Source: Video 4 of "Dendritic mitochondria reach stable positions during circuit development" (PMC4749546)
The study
The authors image mitochondria in the dendrites of retinal ganglion cells (the output neurons of the eye) in intact, flat-mounted mouse retinas kept alive as explants, and ask how development and neuronal activity relate to mitochondrial position and movement.

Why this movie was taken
It compares a normal retina with a model of retinal degeneration. Crx-/- mice model Leber congenital amaurosis; earlier work showed that their ganglion cells fire with abnormal rhythmic hyperactivity from about postnatal day 15 (P15). Both panels are time-lapse confocal recordings of a ganglion cell dendrite at P21, when the normal circuit is mature. Top: wild type (WT). Bottom: Crx-/-. The greyscale signal is mtYFP, a yellow fluorescent protein targeted to mitochondria; the dendrite itself has no separate marker here. Scale bars are 5 µm in each panel; the bars differ in length, so the panels are at different magnifications. Frames were taken at 0.9 Hz (about 1.1 s apart); the printed clock runs from 00:00 to 02:12 (min:s). Playback is 15 frames per second.

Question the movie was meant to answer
How do dendritic mitochondria behave over time in P21 Crx-/- retina compared with wild type?

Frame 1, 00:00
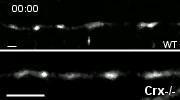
Retinal ganglion cells collect bipolar and amacrine cell input along their dendrites, and the mitochondria stationed there supply ATP for ion pumping and synaptic signalling and also buffer calcium. In neurons generally, kinesin and dynein carry mitochondria along microtubules through Miro/TRAK adaptors, while calcium binding to Miro, or anchoring to the cytoskeleton, can stop them. In many neurons the mobile share falls with maturation. The experiment asks whether the rhythmic hyperactivity reported in Crx-/- ganglion cells, which follows photoreceptor failure, changes that balance at P21: it could halt mitochondria through calcium, remobilise them, or leave a settled population undisturbed.

At the start, both dendrites hold mitochondria strung in single file, with mtYFP concentrated in compact or elongated bodies joined by much fainter stretches. Some larger bodies are probably several mitochondria lying too close to resolve. By the scale bars, the wild-type bodies are roughly 2–9 µm long and the Crx-/- bodies roughly 1–3 µm. However, the wild-type row is also about three times thicker by its bar (about 2 µm against 0.7 µm), so coarse imaging or an imprecise bar probably inflates its sizes and no genotype difference can be read from them. The Crx-/- dendrite has not lost its mitochondria or broken them into uniform small fragments. One frame cannot reveal motility, and because the Crx-/- panel is magnified about fourfold more by the bars, equal displacements will look larger there.

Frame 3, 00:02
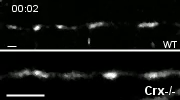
Most mitochondria in both dendrites hold their stations over these two seconds, as expected if mature dendritic mitochondria are anchored or disengaged from motors. The wild-type bodies keep their order and spacing, and their changes in brightness and outline are no larger than frame-to-frame flicker.

The exception is in the Crx-/- dendrite, where the mtYFP peak in the second body shifts about 1 µm toward its neighbour while the body's far end stays put. The compact bright spot first spreads into a streak, and its brightest part then lies at the opposite end. That is roughly 0.4 µm/s, within the range reported for motor-driven mitochondria in neurons. One possibility is a small mitochondrion sliding along a stationary one. A reshaping or tilting mitochondrion passing through the focal plane would look similar, so this is only a candidate movement. Sustained displacement would be needed to call it transport, and nothing here yet shows that the Crx-/- population has been remobilised.

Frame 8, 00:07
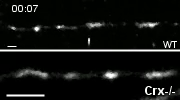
Mitochondria in both dendrites stay anchored through these five seconds. The wild-type bodies keep their order and spacing, with only flicker in outline, and the other Crx-/- bodies also hold position.

The change is again in the first pair of Crx-/- mitochondria. After its inward step of about 1 µm, the mtYFP peak of the second body pauses over the junction with the first for three to four seconds, then softens and begins to spread back outward at 00:07. The dim notch between the two fills, and they form one fairly even, arched band about 4 µm long whose outer ends barely move. The pair's total mtYFP stays the same, so signal has been redistributed within it and has not been lost.

A small mitochondrion that slid inward and paused across its neighbours would give this picture, with a stationary partner left at the outer end. Fusion could also produce it, since joining the matrices would let mtYFP mix and even out, and so could two abutting mitochondria flexing slightly. A stop after about 1 µm is not yet sustained transport, and no mitochondrion has left its neighbourhood in either dendrite.

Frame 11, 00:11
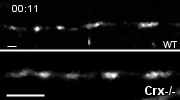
The bright Crx-/- mitochondrion of the first pair reverses, moving back outward while its neighbours stay at their stations. From 00:08 its mtYFP gathers again into a compact peak and travels about 0.6 µm toward the outer end of the pair by 00:11, undoing most of the inward shift seen at 00:02. A dim notch reopens behind it, and the first body stays dimmer and more drawn out.

Lasting fusion, suggested at 00:07, is therefore unlikely. Brief kiss-and-run fusion followed by fission is possible, but matrix mixing should leave the partners more alike in mtYFP, not this unequal. A small mitochondrion sliding in and out over stationary partners explains the shift, merging and separation most simply. Opposing kinesin and dynein pulls or an elastic tether could drive that, and flexing or tilting of a longer organelle remains possible. Drift cannot explain it, because the other Crx-/- bodies do not move with it.

The wild-type mitochondria also change outline without leaving their places, so local wobble is not specific to Crx-/-.

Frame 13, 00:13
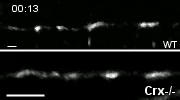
A small mitochondrion pulls away from the first Crx-/- pair, continuing the outward movement that began at 00:08, while its neighbours stay anchored. Over these two seconds its mtYFP peak first stretches into a streak and then stands apart as a compact body, having advanced about 1.5 µm toward the third mitochondrion at roughly 0.7 µm/s. It carries signal with it: the pair loses about a fifth of its mtYFP as the gap ahead gains a similar amount. A dimmer body remains at the outer end of the pair, where the bright one had lain. The third, fourth and fifth bodies barely move, so drift of the whole dendrite cannot account for it.

This is the clearest movement so far, and it best fits a small mobile organelle leaving a stationary partner that it had overlapped. A kinesin or dynein run could drive it at this speed. Fission from a partner just beforehand is possible, but simple separation of organelles that were never joined would look the same. About five seconds of outward movement do not yet make a long-range run.

The wild-type mitochondria keep their stations; faint tails between them come and go like earlier flicker.

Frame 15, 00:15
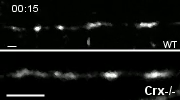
The small Crx-/- mitochondrion that pulled away at 00:13 has nearly stopped and now sits against the third mitochondrion. It advances only about 0.2–0.3 µm in these two seconds, against roughly 1.5 µm in the two before. The dim notch ahead of it partly fills, in part because the third body's near side shifts a similar distance back toward it. The small body still has its own bright mtYFP peak, so this is contact or close overlap, with no evidence of fusion. A clearer gap behind it makes it look more like a separate organelle than a flexing end of its former partner.

Its outward trip since 00:08 now totals about 2.5 µm. A short run then a pause is compatible with a motor pull ended by detachment, tethering or a crowded dendrite. It is a real relocation, though too short to call long-range transport.

The fourth and fifth Crx-/- mitochondria and the wild-type population keep their stations, with only small changes in outline.

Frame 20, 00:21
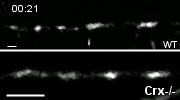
The small Crx-/- mitochondrion has closed up against the third one, and the two now share a single outline. It creeps forward from rest after about 00:17, its mtYFP peak advancing some 0.8 µm by 00:20 before it can no longer be told from its neighbour at 00:21. The third body's far end stays put, and the gap behind the small one persists. That lasting gap supports a relocation from one neighbour to the next, made in two steps with a pause between them, as intermittent motor pulls would give. The even mtYFP could reflect fusion and matrix mixing, but overlap would look the same, and the similar band at 00:07 came apart within seconds.

In the wild-type dendrite, the dim mitochondrion between the third and fourth bright bodies becomes more compact, its centre wavering by up to about 1 µm toward the fourth. Reshaping or refocusing is as likely as transport, because the movement is not sustained from frame to frame. The larger mitochondria remain anchored, with no long-range transport.

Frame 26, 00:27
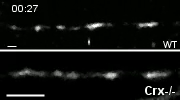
The small Crx-/- mitochondrion separates again from the third one, so the shared outline at 00:21 was most likely overlap or close contact without lasting fusion. A dim notch opens between them from about 00:24 and is clear by 00:27. The small body's trailing edge slips back roughly 0.5 µm toward its original partner, narrowing the gap behind it, while the third body's far end stays put. Brief fusion followed by fission remains possible.

This slow retreat, about 0.1–0.2 µm/s, fits a mitochondrion jostling between two anchored neighbours. Slack in a tether, opposing kinesin and dynein pulls, or simple reshaping could each produce it, and none amounts to net transport.

In the wild-type dendrite, the dim mitochondrion between the third and fourth bright bodies stretches and dims, its centre wavering by about 1 µm with no sustained advance. That weakens the transport reading at 00:21. The larger mitochondria in both dendrites remain at their stations, so local wobble still outweighs any travel.

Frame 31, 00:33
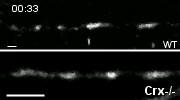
The small Crx-/- mitochondrion turns round again and rejoins the third one, which makes it look like a shuttle between anchored neighbours. It first keeps slipping back, by about 0.4 µm up to 00:31, opening the notch ahead of it. It then reverses and crosses to the third mitochondrion within about two seconds: its peak advances about 0.6 µm by 00:32, and by 00:33 it has closed up and the pair is one compact outline, while the third body's far end moves little. A slow slip back followed by a quick return suits a tethered organelle tugged intermittently by a motor, or alternating pulls by opposing motors. The signal in the gap behind falls to background as the third body's brightens, so a body has moved in and the change is not refocusing alone. The pair separated after a similar merger at 00:21, so this one is not evidence of lasting fusion.

The tail of the first Crx-/- mitochondrion stands out as a separate small body, clearest at 00:32. A dim peak has stayed at that spot since the small mitochondrion left it at 00:13, so it is probably the stationary partner left behind. The fourth and fifth Crx-/- mitochondria keep their stations.

The wild-type mitochondria keep theirs too, and the dim one between the third and fourth bright bodies makes no sustained advance.

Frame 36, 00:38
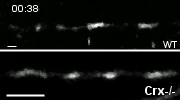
The small Crx-/- mitochondrion and its third neighbour now behave as one unit, still merged after five seconds. Their shared outline shortens within the first second as the trailing end draws in by about 0.5–0.6 µm. The mtYFP peak then shifts about 0.5 µm toward the fourth mitochondrion by 00:36 and stays there, at the place the third body occupied alone. The unit holds roughly 60–70% more of the dendrite's mtYFP than the third body did at the start, so the small one has probably moved right over its neighbour, adding its signal to it. The gap behind them widens, so it has not made another return trip.

Fusion would fit this shared, brighter outline, but the pair at 00:21 also looked united before parting, and close stacking remains as plausible. A short motor pull could have carried the small body in, and its halt at an anchored neighbour argues against free-running transport.

The tail of the first Crx-/- mitochondrion resolves again at 00:37 in the same spot, supporting a separate stationary organelle there. The fourth and fifth stay near their stations. In the wild-type dendrite, the dim mitochondrion alternates between a spot and a thin streak without net advance, and its brighter neighbours remain anchored.

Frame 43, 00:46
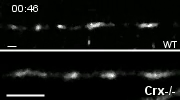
The main mitochondria in both dendrites stay anchored over these eight seconds, and the small Crx-/- mitochondrion makes no further trip between its neighbours. It and the third body have now shared one outline for about 13 seconds, longer than the merger around 00:21. That makes fusion somewhat more plausible, but the mtYFP peak still wanders by about 0.2–0.3 µm and a dimmer shoulder shows on the trailing side at 00:45, so two tightly packed organelles remain possible.

A dim body beside the fourth mitochondrion, on the side facing the third, draws in over about six seconds. At 00:38–00:42 it stands clear or joined by a faint bridge; by 00:44 it is a bright lobe about 0.6 µm closer, and by 00:46 it is hard to distinguish from the main body. The fourth body's share of the mtYFP rises slightly as the dim body's falls, which favours a small mitochondrion pulled alongside, or an extension retracted, over one merely tilting out of focus.

In the wild-type dendrite, the first three bodies brighten at fixed positions, especially the third from about 00:44, while the fourth does not. Their shared brightening suggests a local focus change more than a change in mitochondrial state. The dim one beside the third shows no net advance.

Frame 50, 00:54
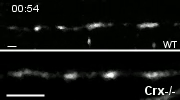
A faint Crx-/- organelle may be travelling between the third and fourth mitochondria while the main bodies stay at their stations. A dim spot appears just beyond the third body at 00:52 and lies about 1 µm nearer the fourth by 00:54, roughly 0.4 µm/s. That is compatible with a small mitochondrion on a motor, but its mtYFP is barely above the faint signal of the gap, so this is only a candidate.

The unit formed by the small body and its third neighbour rearranges internally without coming apart. Its mtYFP peak holds until 00:53 and then moves back about 0.3 µm toward the first pair at 00:54, with its trailing edge almost fixed. The unit becomes more compact and evenly filled. Some 21 seconds of shared outline and this evening-out favour fusion a little, but tight overlap or tilting still fits.

In the wild-type dendrite, the first mitochondrion dims in place while the second stays bright. A uniform focus shift cannot explain both, though slight local tilting could. The dim mitochondrion alternates between spot and streak with no net advance.

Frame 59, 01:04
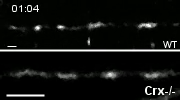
The Crx-/- unit formed by the small mitochondrion and its third neighbour stretches back toward the first pair while its far end stays anchored. Its outline grows from about 1.9 to 2.7 µm as the trailing edge retreats roughly 0.8 µm over ten seconds, narrowing the gap behind. At about 0.08 µm/s and spread over the whole interval, this is much slower than the forward step at 00:13, so recoil of a tether, opposing motor pulls or tilting back into the focal plane seems likelier than a free motor run.

The mtYFP thins as the unit lengthens, and an uneven shoulder appears at 00:59, but no lasting notch opens. A single fused organelle elongating would look like this, as would two overlapping ones sliding partly apart. The compaction at 00:54 was therefore not a stable state, which weakens its modest support for fusion.

The fourth and fifth Crx-/- mitochondria and the wild-type population keep their stations, and the dim wild-type one still wavers without net advance.

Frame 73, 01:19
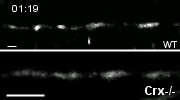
A dim mitochondrion transfers from the fifth Crx-/- mitochondrion to the fourth. mtYFP extends from the fifth's near end by 01:09 and forms a body that stands nearly separate at 01:12–01:14, almost still for some three seconds. It then bridges the gap and by 01:16 its bright part lies about 1.8 µm nearer the fourth, so most of the move takes about two seconds, near 0.8 µm/s. By 01:17 it is a tail on the fourth, and the gap beside the fifth has reopened. Signal moved with it: the fifth's share of the dendrite's mtYFP falls by about a fifth over the interval as the fourth's rises by a similar amount. A pause followed by a quick step suits an interrupted motor run. The fourth also extended toward the fifth from 01:09, so reaching and retraction by the two neighbours may contribute. Joining the fourth does not establish fusion.

The unit formed by the small and third mitochondria stays long, and two mtYFP peaks about 1.6 µm apart are resolved in most frames from 01:07. That favours overlapping organelles sliding apart over lasting fusion, although fission remains possible.

All the Crx-/- bodies dim together by about 01:11, which points to bleaching, illumination or focus. The wild-type mitochondria stay anchored; the dim one beside the third changes shape without sustained advance.

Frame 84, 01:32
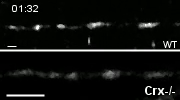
The Crx-/- unit comes apart, and its trailing part moves back to the tail of the first pair. Between 01:22 and 01:24 the shallow notch becomes a clear gap. The trailing mtYFP peak slips back about 0.9 µm in two seconds, while the third mitochondrion keeps its place as a compact spot. The small body then wavers by a few tenths of a micrometre. If it is the same organelle throughout, it has returned most of the way but stopped about 1 µm short of where it set out before 00:13, and the first pair has not regained the mtYFP it lost then. Movement in both directions suits opposing motor pulls or a tether better than one-way transport. The third body is left close to its original brightness relative to its neighbours, so about 50 seconds of shared outline probably reflected overlap, though fusion followed by fission cannot be excluded.

The fourth Crx-/- mitochondrion shortens from roughly 3 to 2 µm, mostly by 01:22, as its new tail draws in. It keeps its raised share of the mtYFP after the tail has gone, and the fifth stays depleted. That supports the transfer seen by 01:19: the dim organelle now lies over, or has joined, the fourth.

The wild-type mitochondria stay anchored; the dim one still alternates between spot and streak.

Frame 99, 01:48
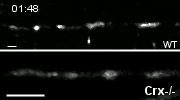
The Crx-/- mitochondria have returned to jostling around fixed stations, and the return that ended by 01:24 is not followed by another crossing. The small mitochondrion stays against the first body's tail for these 16 seconds. It blurs into that tail around 01:35 and 01:43, then stands out again as a compact mtYFP spot by 01:46–01:48, with its peak ranging over little more than 0.5 µm in most frames. Repeated blending and reappearance suits two adjacent organelles tilting or sliding over each other better than repeated fusion and fission. The third mitochondrion broadens toward it, but a notch persists, so they have not reunited.

The fourth and fifth Crx-/- mitochondria keep their places, and the fourth stays brighter relative to the fifth than it was before the transfer at 01:19. Faint mtYFP between the third and fourth shifts without any body crossing the gap.

The wild-type mitochondria also stay anchored. A mitochondrion beside the main row, perhaps in a branch or another process, alternates between a streak and a shorter spot without leaving its place. Local shape or focus changes therefore continue in both retinas, with no sustained transport in either.

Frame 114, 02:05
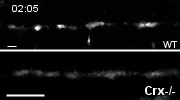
The fourth Crx-/- mitochondrion spreads along the dendrite from both ends while its centre stays put. Its outline extends about 0.7–1 µm toward the fifth by about 02:00, and dimmer mtYFP then reaches toward the third by 02:05, so a body of about 2 µm becomes 3 µm or more. Its central share of the dendrite's mtYFP falls by about a quarter as the gaps on both sides gain, so material moves outward and bleaching alone cannot explain it. Spreading in opposite directions argues against transport of the whole organelle. Because dim bodies had joined the fourth from either side, at 00:46 and 01:19, overlapping small mitochondria sliding out again is a likely reading; opposing motor pulls stretching one organelle would look similar.

The small mitochondrion steps back about 0.8 µm toward the first pair by 01:52–01:54, then drifts forward a few tenths of a micrometre. It stays apart from the third. The tail of the first Crx-/- mitochondrion resolves again as a separate body beside it, strengthening the case for a cluster of distinct organelles.

The wild-type mitochondria remain anchored; the dim one beside the third shortens again without sustained travel.

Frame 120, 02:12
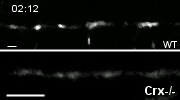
The small Crx-/- mitochondrion moves again from the first pair to the third mitochondrion, so the return that ended by 01:24 was not its last move. Its mtYFP peak advances about 1 µm by 02:08, opening a gap behind it, and a little further to touch the third at 02:10–02:11. The two peaks stay distinct and a notch is clear at 02:12, so contact or overlap fits better than fusion. This repeated crossing supports a mobile organelle confined between anchored neighbours, perhaps by a tether or opposing motors.

The fourth Crx-/- mitochondrion partly shortens, mainly at its end toward the fifth, supporting reversible stretching or overlap, although general dimming may hide its tips. The wild-type mitochondria stay anchored, the dim one wavering as before.

Over 132 seconds, the main bodies of both dendrites hold their stations and neither dendrite shows long-range transport. The Crx-/- dendrite does show short runs of 2–3 µm by small mitochondria, which have no clear counterpart in this wild-type segment. The hyperactivity reported for Crx-/- cells therefore need not remobilise a settled population. One segment per genotype cannot tell whether these local runs belong to the mutant, and the higher Crx-/- magnification makes small movements easier to detect there.

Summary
Retinal ganglion cell dendrites need local ATP and calcium buffering. In neurons generally, kinesin and dynein move mitochondria along microtubules, while tethers or calcium-sensitive Miro can hold them in place. Over 132 s, the larger mtYFP-labelled mitochondria in both P21 dendrites kept their order and stations, as anchored organelles would; the main Crx-/- bodies wandered by only about 0.1 µm. In wild type, the five bright bodies of the main row stayed put from 00:00 to 02:12, while a dim one beside the third changed shape without net advance.

In the Crx-/- dendrite, one small mitochondrion ran about 2.5 µm outward from the first pair between 00:08 and 00:15, merged with the third body by 00:21, slipped back by 00:31 and covered the third again from 00:33. It separated, returned to the tail of the first pair by 01:24, and moved back against the third by 02:12. Its whole range was at least 3.5 µm, in runs of roughly 0.4–0.8 µm/s with pauses and reversals. A second, dimmer organelle passed from the fifth body to the fourth around 01:09–01:19, carrying about a fifth of the fifth body's signal. The fourth body later spread from both ends around a fixed centre.

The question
In this movie, most P21 Crx-/- dendritic mitochondria behave like wild-type ones: they are stationary, with local wobble and no long-range transport. The frames at 00:00, 00:38, 01:19 and 02:12 show the main bodies at the same stations in both dendrites. The exceptions are Crx-/- small mitochondria (00:13, 00:33, 01:16, 01:24, 02:08), which make short runs between anchored neighbours. By a criterion used in cultured neurons, displacement of more than 2 µm, the first would count as mobile, and its speed is within or near the dendritic averages of 0.4–0.6 µm/s reported there (PMC5400476). Another P21 wild-type dendrite from this study (Video 1), at finer scale, also holds its stations with no such shuttle, whereas P9 mitochondria there cross many micrometres.

The movie answers the question partly. It shows that a settled population can persist in a Crx-/- retina. One segment per genotype, about two minutes and unequal magnification cannot decide whether the short runs reflect the mutant or chance. Activity was not recorded here, so the movie does not test hyperactivity's effect directly.

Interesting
1. The small Crx-/- mitochondrion shuttles between anchored neighbours. Opposing motors or an elastic tether could confine it. I am confident of the movement, because mtYFP leaves the first pair and appears first in the gap and then at the third body. I am less sure of its identity while merged, and of its cause. Photoactivating that one organelle, then inhibiting dynein or depolymerising microtubules or actin, would test this.

2. Crx-/- mitochondria merge and part repeatedly, and small ones join the fourth before it spreads again. This could be overlap, stretching or transient fusion; I favour overlap with moderate confidence. Matrix photoactivation would show whether contents mix, and super-resolution volume imaging would separate true length changes from tilt.

3. Crx-/- mtYFP falls to under half by 02:12, while the wild-type signal in this movie is maintained. All the Crx-/- bodies dim together, most steeply around 00:55–01:11, and the wild-type dendrites in Video 1, also imaged at high zoom, fade to about half. Bleaching, with some focus or illumination change, is therefore the likely cause, and a genotype effect such as matrix acidification is not needed. Matched illumination with a ratiometric matrix pH sensor would settle it.

